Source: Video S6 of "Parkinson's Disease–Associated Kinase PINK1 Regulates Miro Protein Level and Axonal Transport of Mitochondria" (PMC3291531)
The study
The authors change the levels of PINK1, of the mitochondrial transport protein Miro, and of mitochondrial fission or fusion proteins in Drosophila, and film mitochondria in motor axons of living, anaesthetised third-instar larvae.

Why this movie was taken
It is the larva overexpressing Fis1, a mitochondrial fission protein, one of the genotypes in which the fission/fusion machinery is manipulated directly, for comparison with the wild type and the PINK1 and Miro genotypes. Mitochondria in motor neurons carry mitoGFP (green; OK6-Gal4 driver). The view is a segmental nerve lying horizontally, close to the ventral ganglion, which is towards the right; movement to the left is anterograde (away from the cell bodies), to the right retrograde. Just before filming, a central stretch of about 61.5 µm was photobleached, so that mitochondria entering it from either side can be followed. Single panel, 2 s per frame, 300 s in total; field about 98 × 14 µm, scale bar 10 µm.

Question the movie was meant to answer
How do mitochondria move along the axons in each direction, and what is their shape, when Fis1 is overexpressed?

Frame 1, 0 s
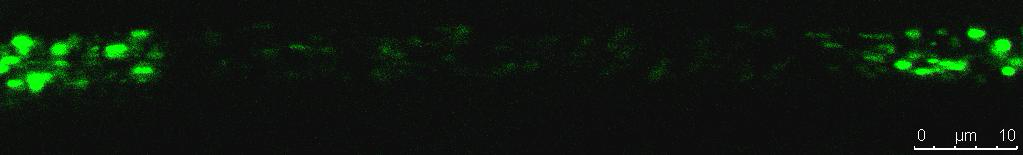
The segmental nerve is a bundle of motor axons linking cell bodies in the ventral ganglion to distant muscle, and its mitochondria supply ATP and buffer calcium along the way. In work on other axons and flies, Miro on the outer membrane, with the adaptor Milton, couples mitochondria to kinesin-1 for anterograde runs toward microtubule plus ends. Dynein drives the retrograde return, and many mitochondria stay parked. Fis1 promotes fission, so its excess should favour short mitochondria; the test is whether altering division also alters how many move, which way and how fast.

At this moment mitoGFP marks two bright reservoirs, one distal and one on the ganglion side, flanking the bleached stretch. Faint spots persist there, so resident mitochondria are probably still in place with most of their GFP bleached; bright arrivals should stand out against them. Mitochondria in the flanks are mostly round or short ovals, roughly 1–2 µm long, with a few longer profiles on the ganglion side and no long threads. That fits enhanced fission but does not prove it without the wild type. The larger angular masses on the distal side may be several mitochondria overlapping in neighbouring axons, and saturation enlarges them. One frame cannot tell moving from parked mitochondria.

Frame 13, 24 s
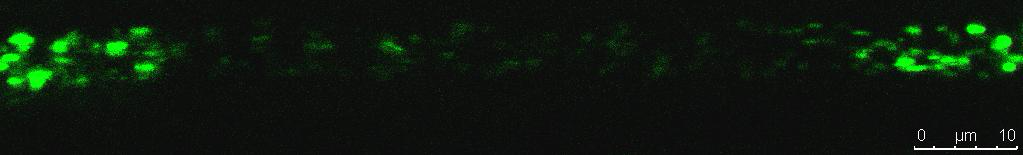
Mitochondria are being carried in both directions while most stay parked, so the transport machinery is working despite excess Fis1. A short mitochondrion in the distal part of the bleached stretch covers about 9 µm toward the ganglion in 24 s (near 0.4 µm/s), as dynein cargo should. It goes in bursts: it gains 5–6 µm by 12 s, almost stands still until 18 s, then leaves at about 0.55 µm/s. It was already inside at 0 s, so it either entered just after bleaching or kept some GFP. A fainter one probably follows it in from the distal edge.

From the ganglion side, a short mitochondrion travels anterograde at roughly 0.2 µm/s and a neighbour creeps about 1–2 µm, slower progress that probably reflects pauses in kinesin-driven runs. Behind them, bright mitoGFP shifts out of the long cluster by about 4 µm and reaches a parked oval, leaving a thinner, gapped cluster. The earlier long profile was therefore at least partly overlapping mitochondria. Their meeting need not be fusion, since they may lie in different axons.

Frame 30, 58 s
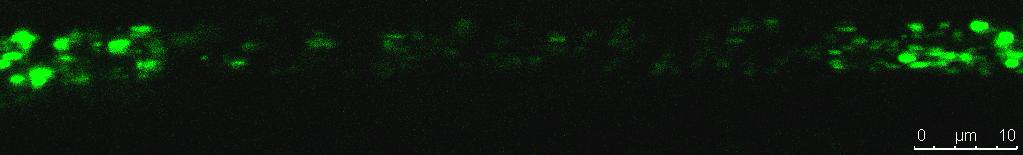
Retrograde transport now dominates what can be followed. The leading mitochondrion covers about 16 µm in 34 s (near 0.45 µm/s), again unevenly, slowing to 0.1–0.2 µm/s between 30 and 36 s and reaching about 0.6 µm/s later. Dynein engagement probably varies, or opposing kinesin or local obstacles slow it.

Several more follow, most of them faint. A brighter short oval emerges beside a parked mitochondrion at the distal edge by 36–40 s and travels about 6–7 µm inward by 58 s, passing a smaller, slower one. They overlap at 52 s but separate again, so this was a crossing, probably between axons or tracks, not lasting fusion.

Kinesin-driven motion is slower but far from arrested. Two faint mitochondria in the ganglion-side part of the bleached stretch each advance 7–8 µm, about 0.2 µm/s on average and near 0.33 µm/s in their best stretches. The mitochondrion that had met the parked oval comes out past it by 34 s and runs on about 5 µm, leaving the oval in place, so their contact was no lasting fusion. A neighbour at the bleach edge creeps only 2–3 µm. The large flanking mitochondria stay parked, with no clear division; the movers remain short.

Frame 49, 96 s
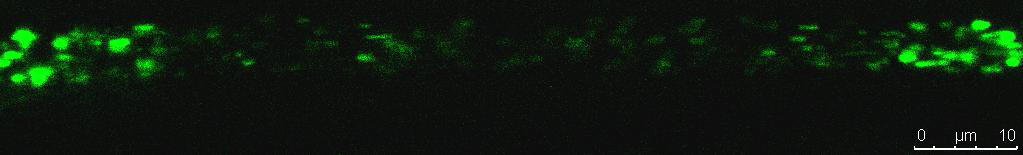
Dynein-directed transport still outpaces anterograde transport, but its runs are uneven. The short retrograde mitochondrion that entered earlier covers about 12 µm in 38 s, averaging 0.45 µm/s until 76 s and then about 0.2 µm/s. A thin mitochondrion follows a nearby path at roughly 0.3 µm/s from 76 s. Near the distal edge, a dim newcomer passes a small parked mitochondrion at about 70–74 s, gains some 4 µm and stops from about 86 s. The parked one waits until about 82 s, then sets off and gains about 3 µm. Pausing at different times suggests that each cargo's motors or local obstacles decide, rather than nerve-wide arrest.

The original leader keeps going, about 13 µm at 0.34 µm/s. Near 88 s it crosses a faint anterograde mitochondrion, and both continue, probably in different axons or on separate tracks. That anterograde one covers about 8 µm (0.2 µm/s) and another about 6 µm. At the ganglion-side bleach edge most gain only 1.5–4 µm, while one breaks ahead at about 0.24 µm/s after 76 s, so kinesin drive is slower, not lost. Nearer the ganglion, a tapered profile extends from a large parked mitochondrion by 90–96 s; it could be budding or a neighbour sliding past, and no separation shows fission. Most flanking mitochondria remain parked.

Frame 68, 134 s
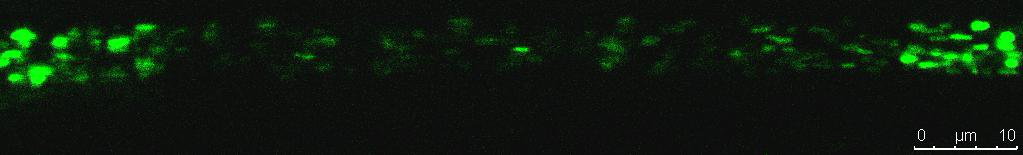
Two short mitochondria leave the large parked mass on the ganglion side one after the other and move anterograde. The tapered profile noted earlier is separate by 102–108 s, lingers, then advances about 2 µm between 116 and 128 s (near 0.15 µm/s). A second protrudes at 128 s and is clear by 134 s. The mass does not obviously shrink, so these are probably kinesin-driven mitochondria sliding past from nearer the cell bodies, although fission cannot be excluded.

Dynein-driven transport remains faster. The bright retrograde mitochondrion travels about 15 µm in 38 s (0.4 µm/s), peaking near 0.65 µm/s at 102–108 s and slowing to about 0.25 µm/s by the end. The smaller one behind it advances, stalls from 108 to 128 s, then restarts, so its pause was reversible, not lasting docking. At the ganglion-side bleach edge, anterograde mitochondria gain only 3–4 µm (about 0.1 µm/s). The movers remain short, while most bright flanking mitochondria stay parked.

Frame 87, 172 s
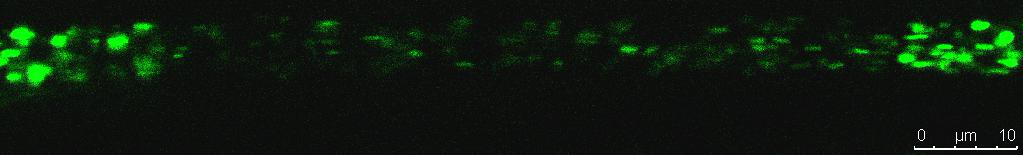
The bright retrograde mitochondrion stalls while others keep running, so the interruption belongs to this cargo and not to the nerve. It makes no net progress from 134 to 140 s, creeps at 0.1–0.2 µm/s until 152 s, then resumes at about 0.45 µm/s, gaining roughly 10–11 µm overall. During that stall a fainter mitochondrion near the ganglion-side bleach edge runs retrograde about 8 µm in 10 s (near 0.8 µm/s). Dynein drive on the stalled one was interrupted, not lost; a tug from kinesin or a local obstacle could explain this. Behind it, one small mitochondrion stays parked from 146 s, and a new short one enters at the distal edge by 166–172 s.

On the ganglion side, a roughly 2 µm mitochondrion glides anterograde about 4 µm at a fairly steady 0.1 µm/s without dividing, so slow kinesin-driven motion is not always caused by long pauses. A very small mitochondrion, distinct from about 126 s, creeps anterograde about 3 µm along the edge of the nerve and passes close to parked neighbours by 172 s. The second mitochondrion to leave the parked mass does pause: it advances about 1 µm, nearly stops from 140 to 160 s, then restarts. A third emerges by 172 s, which favours repeated passage past the mass over fission. Several mitochondria at the ganglion-side bleach edge barely advance.

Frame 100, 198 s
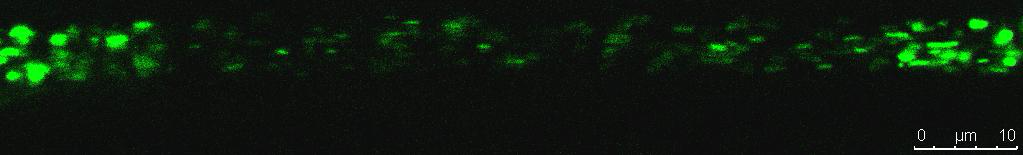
Dynein carries several mitochondria toward the ganglion in separate bursts, so run-and-pause behaviour is common here. The bright leader sprints about 5 µm in 8 s (near 0.65 µm/s), crawls at 0.1–0.15 µm/s from 184 to 192 s, then restarts. The next moves at about 0.35 µm/s until 190 s and stops. The newest entrant gains about 10 µm, at 0.4–0.6 µm/s between pauses at 176–180 and 190–194 s. The fastest is near the ganglion: from 178 s it covers about 11 µm in 18 s, nearing 1 µm/s at 190–194 s, and enters the ganglion-side flank. These pauses overlap only partly, again favouring local motor or track control.

Kinesin-driven motion remains slower: a short mitochondrion near the leader drifts anterograde about 3 µm (0.1 µm/s), while an adjacent one stays parked. In mid-segment, opposing movers converge and overlap by 198 s, probably in different axons. On the ganglion side, the second and third mitochondria to pass the parked mass, about 1.6 and 1.8 µm long, come end to end and look like one 3 µm profile by 194 s. Overlap or fusion could explain this, since nothing here reports matrix mixing. The very small mitochondrion slides along a parked oval and comes clear beyond it by 196–198 s. No mitochondrion clearly divides, so fission is inferred from short shape alone.

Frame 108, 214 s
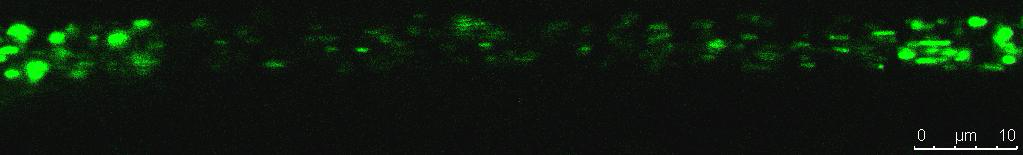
Dynein-driven transport stays fast but episodic. The newest entrant gains nearly 8 µm in 16 s: it sprints about 4 µm in the first 4 s (near 1 µm/s), stops beside a parked mitochondrion from about 202 to 210 s, then leaves at 0.6–0.9 µm/s. The parked one is still in place afterward, so they met without lasting fusion; whether the neighbour obstructed it is a guess. In mid-segment, two short mitochondria run retrograde into a dim resident cluster, and the lower one appears to pass through at roughly 0.6 µm/s, probably along separate tracks or axons. The probable leader, meanwhile, makes no net progress among its neighbours.

Kinesin-driven movers still manage only 0.1–0.15 µm/s. The very small, round mitochondrion that slid along the bright oval at the ganglion-side bleach edge draws away from it, travels about 2 µm and slows by 212 s. It was already a separate body nearer the ganglion before it reached the oval, so it was not split off from it here; how it became so small is not visible. Its progress shows that even a mitochondrion well under 1 µm long can hold working motors.

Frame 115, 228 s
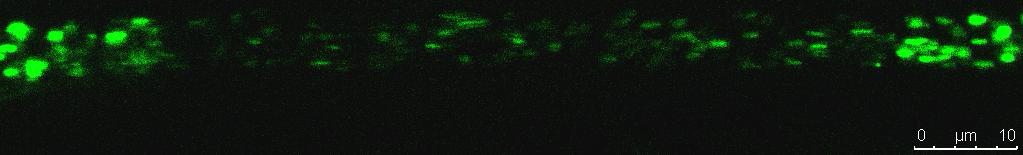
Another short mitochondrion emerges beside the large parked mass on the ganglion side: the mass grows a taper by 218 s, and an oval about 1.5 µm long is clear of it by 220 s. It gains about 0.7 µm in that step, then creeps less than 0.1 µm/s. The mass regains its former outline, so kinesin probably carried a mitochondrion out from behind it. That repeated pattern favours passage over Fis1-driven fission without excluding it.

Dynein again works in bursts. The newest entrant runs about 7 µm at 0.7 µm/s until 224 s, then stops. A longer mitochondrion behind it covers about 3 µm at 0.5 µm/s until 220 s and then slows sharply, while the probable leader remains stalled.

Anterograde movers manage roughly 0.15–0.2 µm/s at best on average, one mid-segment and others near the ganglion-side bleach edge. The tiny round mitochondrion there now barely moves and stays separate. Kinesin-driven cargo therefore also pauses, as well as travelling slowly.

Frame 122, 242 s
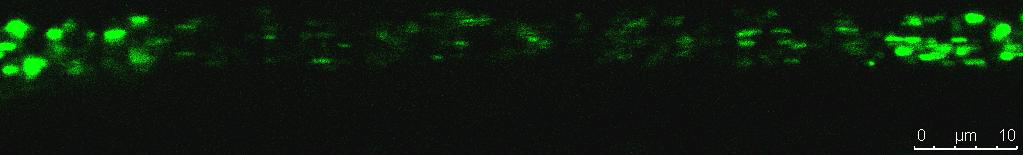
Mitochondria keep entering from both reservoirs, the retrograde ones in faster bursts. At the distal edge a short mitochondrion moves inward about 2 µm at 0.2 µm/s, and a dimmer one follows by 240–242 s. Nearer the ganglion, one probably covers about 6 µm at 0.45 µm/s, then slows on reaching an anterograde neighbour around 238 s. Beside it the bright leader is moving again: it advances about 2 µm, pauses from 236 to 240 s, then restarts.

Kinesin-driven movement is slower but steadier. Two short mitochondria near the ganglion-side bleach edge leave each other behind, at about 0.25 and 0.13 µm/s, so speed differs between cargoes even in this direction.

In the ganglion-side cluster, the profile made when two ovals came together at 194 s lengthens again, its front moving anterograde at about 0.13 µm/s. By 242 s it is about 3.6 µm long with two separate bright centres about 2 µm apart. That length is close to the sum of the two ovals that met (1.6 and 1.8 µm), so the waist most simply marks two mitochondria that stayed side by side and are sliding relative to each other. Transient fusion followed by division cannot be ruled out.

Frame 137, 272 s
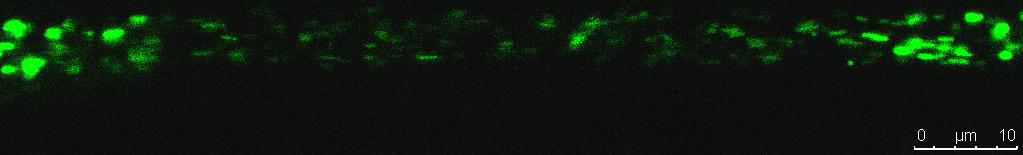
Dynein keeps carrying mitochondria back toward the ganglion in bursts. In the distal half of the bleached stretch, a short bright mitochondrion covers about 10 µm by 262 s, peaking near 0.8 µm/s, then stalls. The long-followed leader accelerates from about 0.25 to 0.5 µm/s and reaches the ganglion-side bleach edge by 272 s. Having entered at the distal edge near 40 s, it has crossed the whole bleached stretch at about 0.28 µm/s, stalls included. In mid-segment, several mitochondria crowd into one slanted profile by 272 s; overlap between axons is likelier than fusion.

Kinesin-driven cargo stays slower: one mitochondrion drifts about 4 µm at 0.13 µm/s. The tiny round one hops about 1.3 µm by 248 s, nearly stops for 20 s, then restarts, so its own anterograde run is also interrupted.

The two-centred profile in the ganglion-side cluster makes little progress until 256 s, then moves clear of its neighbours by 266–268 s. Two bright centres about 1.7 µm apart are plain at 262–266 s, and the profile then shortens to about 2.5 µm, with a step along it by 272 s. That suits two mitochondria overlapping more or less as they travel together, rather than one body of fixed length. Most bright flanking mitochondria remain parked.

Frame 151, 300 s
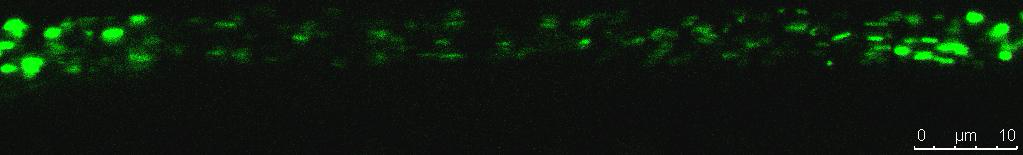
The paired profile on the ganglion side finally comes apart, which looks like division but has a simpler reading. It is stepped at 272–276 s; by 282–284 s it has parted into two mitochondria of about 1.4–1.5 µm. The front one moves anterograde, while the rear nearly parks. Two separate ovals of nearly this size (1.6 and 1.8 µm) came together at 194 s and showed two centres on the way, so the likeliest event is that the same two mitochondria, in one axon or in neighbours, went their own ways. Fusion followed by Fis1-driven fission would leave a similar picture and cannot be excluded; faint retrograde mitochondria also cross beside them at 276–282 s. The crowded mid-segment profile likewise resolves into separate mitochondria by 282–286 s, supporting overlap over fusion.

Dynein-driven cargo still runs in bursts. One distal mitochondrion gains about 7 µm, pausing at 286–290 s; another, nearly stalled, hops about 2 µm by 290 s and stops. The tiny round one makes only 2 µm anterograde.

Over 300 s, transport persists both ways, with retrograde bursts faster than the slow anterograde drift, and mitochondria are mostly short. Attributing either feature to Fis1 needs the wild type.

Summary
Motor axons move mitochondria between ganglion cell bodies and distant muscle. From other work, kinesin-1, linked through Miro and Milton, drives anterograde runs, and dynein drives the return (PMC7186335); here motors are inferred from direction alone. At 0 s, bleaching left bright mitochondria in both flanks and faint residents between them. Retrograde mitochondria kept entering from the distal edge, averaging about 0.35–0.47 µm/s over long stretches. Their runs were episodic: the bright leader stalled at 134–140 s and near 200–226 s, yet crossed the whole bleached stretch between about 40 and 272 s (0.28 µm/s, stalls included). Others neared 1 µm/s at 190–194 and 198–202 s. Anterograde mitochondria mostly moved at 0.1–0.2 µm/s, faint ones reaching about 0.33 µm/s before 58 s, some steadily and others with pauses. By 198–228 s, short mitochondria from both flanks occupied much of the bleached stretch. Many large, bright flanking mitochondria stayed near their starting positions to 300 s. Several mitochondria emerged past a ganglion-side mass that kept its outline. Two of them joined end to end at 194 s and parted at 280–284 s at nearly the same sizes. No division was established.

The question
With Fis1 overexpressed, mitochondria still move both ways. Followed retrograde mitochondria are generally faster but burst and pause; anterograde ones are slower. The movers are mainly short, about 1–2 µm, and flanking mitochondria are round or oval, without long threads. The movie shows direction and approximate speed well (0–24, 96–134 and 198–228 s) and shape reasonably well (0, 198 and 300 s). Overlapping axons make anterograde counts, and so a flux ratio, unreliable.

It does not show that Fis1 changed either feature. In the paper's own wild-type movie, mitochondria are also short ovals, most are parked, and anterograde ones drift at about 0.1–0.25 µm/s. In another study's control larvae, mean speeds were 0.23 µm/s anterograde and 0.28 µm/s retrograde, with about 64% stationary (PMC4705540). More retrograde traffic is visible here than in that wild-type movie, but bleaching is also deeper here, so movers are easier to see. Measurements from several matched larvae are needed.

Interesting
First, the parked flanking mitochondria look larger and rounder than the slender movers. Control larval axons show this too, with stationary mitochondria about 77% larger (PMC4705540), so it need not come from Fis1. Confidence is moderate for the difference here, because saturation and overlap enlarge bright profiles, and low for its cause. Unsaturated single-axon imaging, comparing size with mobility in both genotypes, would test whether Fis1 narrows the gap.

Second, neighbouring retrograde mitochondria pause independently and restart, as at 108–152 and 172–198 s; one ran at about 0.8 µm/s while the leader was stalled. This suggests cargo-level motor control or local obstacles rather than nerve-wide arrest. Confidence is fairly high for the pauses, low for the mechanism. Imaging microtubules and calcium alongside single mitochondria, with partial dynein or kinesin reduction, could separate these possibilities.

Third, contacts mimic fission and fusion. The pair that met at 194 s and parted by 284 s, and a tiny round mitochondrion that slid along an oval before emerging at 196–198 s, both looked like division until traced back. The tiny one was already separate by 126 s. Confidence is high for that history, moderate for the pair. Control axons do show real fission and fusion, at about 0.05 events per stationary mitochondrion per minute (PMC4705540), so single events could not implicate Fis1. Photoactivating one partner's matrix and counting mixing and splitting in both genotypes would settle it.

